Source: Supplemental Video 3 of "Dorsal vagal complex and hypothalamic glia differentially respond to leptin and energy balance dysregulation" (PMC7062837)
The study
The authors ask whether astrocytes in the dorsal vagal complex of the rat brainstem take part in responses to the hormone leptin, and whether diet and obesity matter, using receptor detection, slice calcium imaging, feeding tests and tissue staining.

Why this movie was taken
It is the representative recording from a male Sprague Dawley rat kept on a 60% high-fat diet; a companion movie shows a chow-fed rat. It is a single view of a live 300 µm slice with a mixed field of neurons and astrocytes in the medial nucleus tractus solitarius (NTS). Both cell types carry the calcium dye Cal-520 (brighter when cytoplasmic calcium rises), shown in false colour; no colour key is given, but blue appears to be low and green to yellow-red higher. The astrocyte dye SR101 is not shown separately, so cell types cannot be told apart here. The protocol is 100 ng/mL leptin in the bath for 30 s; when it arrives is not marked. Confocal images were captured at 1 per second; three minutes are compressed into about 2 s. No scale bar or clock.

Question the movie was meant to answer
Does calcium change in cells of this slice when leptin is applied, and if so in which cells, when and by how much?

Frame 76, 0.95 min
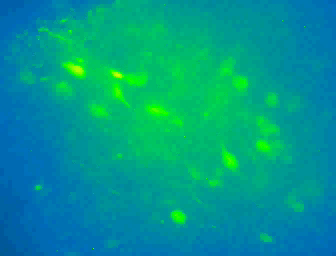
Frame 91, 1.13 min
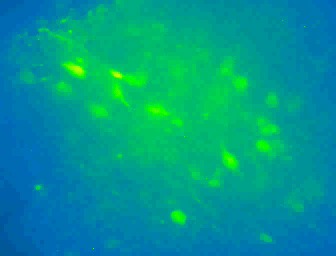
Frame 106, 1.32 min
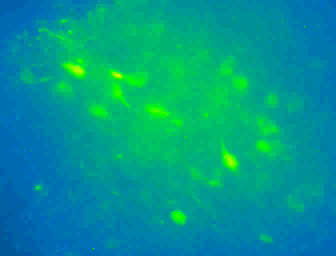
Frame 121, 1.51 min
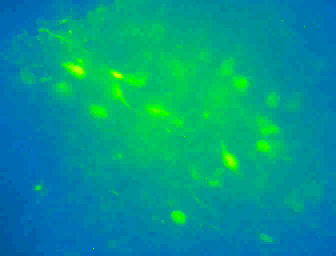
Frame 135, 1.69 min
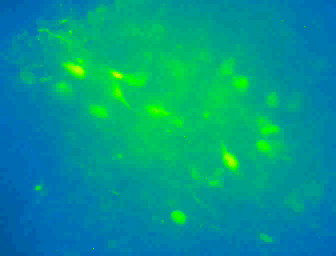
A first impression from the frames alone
Staircase calcium rise onto a plateau that does not recover. Seen: this cell is only moderate at the start. It edges up from about 51 s, jumps in soma and process at about 77-78 s, and partly decays within about 4 s. It surges again near 97-100 and 117-121 s and ends as the brightest core in the field. Established: one discharge or one IP3 release is usually cleared in seconds, and the broad pale soma shows that this dye can report such recovery in the same slice. Inference: entry or release is repeatedly renewed on a raised baseline. Candidates are sustained firing, a plateau depolarisation (for example TRPC-type current), store-operated entry, a delayed leptin effect or slow injury loading. The early partial recoveries argue mildly against simple injury. The small steps before the jump suggest gradual drive reaching a threshold.

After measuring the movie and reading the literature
One brainstem cell's calcium climbs in jerky steps
In a brainstem slice from a rat on a fatty diet, one cell's calcium signal climbed in a series of surges, some partly and some wholly reversed, and was highest as the movie ended, but the movie cannot say whether leptin, spontaneous activity or a failing cell caused it.

What cannot be tested comes first: leptin's arrival is unmarked, there is no vehicle movie, and cell type and membrane damage are not shown. So the cause is open, and the finding rests on one cell in one slice.

The cell does much of what the first reader saw. On a display-colour scale its soma goes from about 154 to 306 units, the largest rise among 16 regions measured; 6 of 16 rise, 8 fall. The climb has 11 peaks. The largest rise takes three frames (102-105), then half of it is lost. Only 6 of 11 surges keep 30% or more of their gain; 5 keep almost none or end below where they began. 'Irregular ratchet' fits better than 'staircase'. The running minimum still climbs from 152 to 290. Events begin at frame 58, earlier than reported, and the signal rises until almost the last frame rather than sitting on a plateau.

The obvious artefacts do not explain the main result. Redraws every 15 frames add a net 2.6 of 153 units, but single redraw jumps reach about 13 units in either direction. The peak at 122 and parts of the falls after 134 and 150 are therefore contaminated, and most movement in the process is redraw. The jump at 103-105 and the rises to 134 and 162 are not. Drift stays below a pixel and the outline keeps its size, though slow focus change could add to the ramp.

In the chow movie, 6 of 12 regions, picked because they rose, start within ten frames of each other and hold 64-99% of their gain to the end. The paper plots minutes-long plateaus in Fig 2f,g. Failure to recover is therefore expected of a leptin responder. The surges are less usual: dips reach 26% of gain before the peak, against 2-12% in the chow cells. That contrast is weakened by one chow cell that dips after its peak, and by different colour maps.

My preferred reading, at about even odds, is a living cell having repeated bursts or store releases, with a sustained component holding the floor up. A neighbour also shows transients on a rising baseline at unrelated times. Fast decay argues against simple summation. TRPC current, store-operated entry and plateau depolarisation are untested. Early injury is less likely but not excluded.

Mixed bursts and long transients are known in untreated striatal slices, and non-recovering cells are a named class in this nucleus. What is left as new is small: a new case of a known kind.

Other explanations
1. Leptin-evoked sustained response with superimposed surges (about 30%). For: Fig 2f,g plots minutes-long plateaus, the astrocyte trace with a two-part rise and brief dip; 6 of 6 selected chow risers stay raised. Against: leptin arrival unmarked, HFD onsets scattered, first event by frame 58, no vehicle.
2. Slow calcium loading of a stressed or dying cell (about 15%). For: the climb does not recover and this cell ends brightest; cells had an ATP/glutamate challenge before leptin. Against: partial recoveries; outline unchanged; already loaded neurons in damaged neonatal cortical slices gave no evoked transients (PMC11232372). That is an end state in other tissue, so an early stage is not excluded.
3. Slow focus change or tilt as main cause (about 4%; may add to the ramp). For: drift grows steadily, as the ramp does; 4 dim right-hand or lower cells fade (c298 104 to 75, c266 110 to 82, c271 125 to 108, c213 133 to 119). Against: cannot make isolated few-frame surges; outline size constant.
4. Redraw or display scaling as main cause (about 1%). Excluded for the main jump and the net soma rise, but it does shape individual steps of up to about 13 units in the soma, and most steps in the process.

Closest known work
Nearest in form: PMC3893197 (opened): untreated striatal slices, neurons and astrocytes, TTX-resistant, store-dependent transients up to about 200 s, bursts and long transients mixed in one cell. Same: repeated and long events in single slice cells. Differs: region, no leptin. Left as new: only a rising floor in one cell in an NTS slice given leptin.
PMC7062837 (source, opened): minutes-long leptin plateaus in an NTS neuron and astrocyte; no ratchet of surges described.
PMC3868892 (opened): rat NST slice neurons and astrocytes; names 'sustained activation' cells (1-6%) that do not recover; low glucose or 2-DG, not leptin.
PMC12858143 (opened): NTS astrocyte calcium oscillations and varied glutamate responses; no ratchet in passages read.
PMC11232372 (opened): injured neurons, tonic high calcium, no evoked transients.
PMC8226082 (opened, keywords gave no match) and PMC6198286 (abstract only): leptin depolarisation via TRPC/Cav3 or Cav2.3; mechanism leads only.
PMC11381032 (opened): NTS leptin-receptor neurons, electrophysiology.
PMC3547795, PMC6087883, PMC7311679 (opened): nothing matching in passages read.
PMC1665513 (could not be opened): by title, alpha-1 adrenergic calcium oscillations in solitary nucleus neurones; possible close precedent.

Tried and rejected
Redraw as main cause: rejected for the net rise and main jump, not for every small step. Drift or focus as cause of surges: rejected. Display gain: background flat while other cells dim. Shared event timing with neighbours: none found, though the upper paired cell brightens weakly at 129-134. Duplicate-frame test to settle the clock: no exact repeats, inconclusive. Metric dependence: top-80-pixel trace and alternative colour metric correlate 0.999 and 0.997. dF/F could not be recovered (no colour key), and amplitudes cannot be compared between the two colour maps.

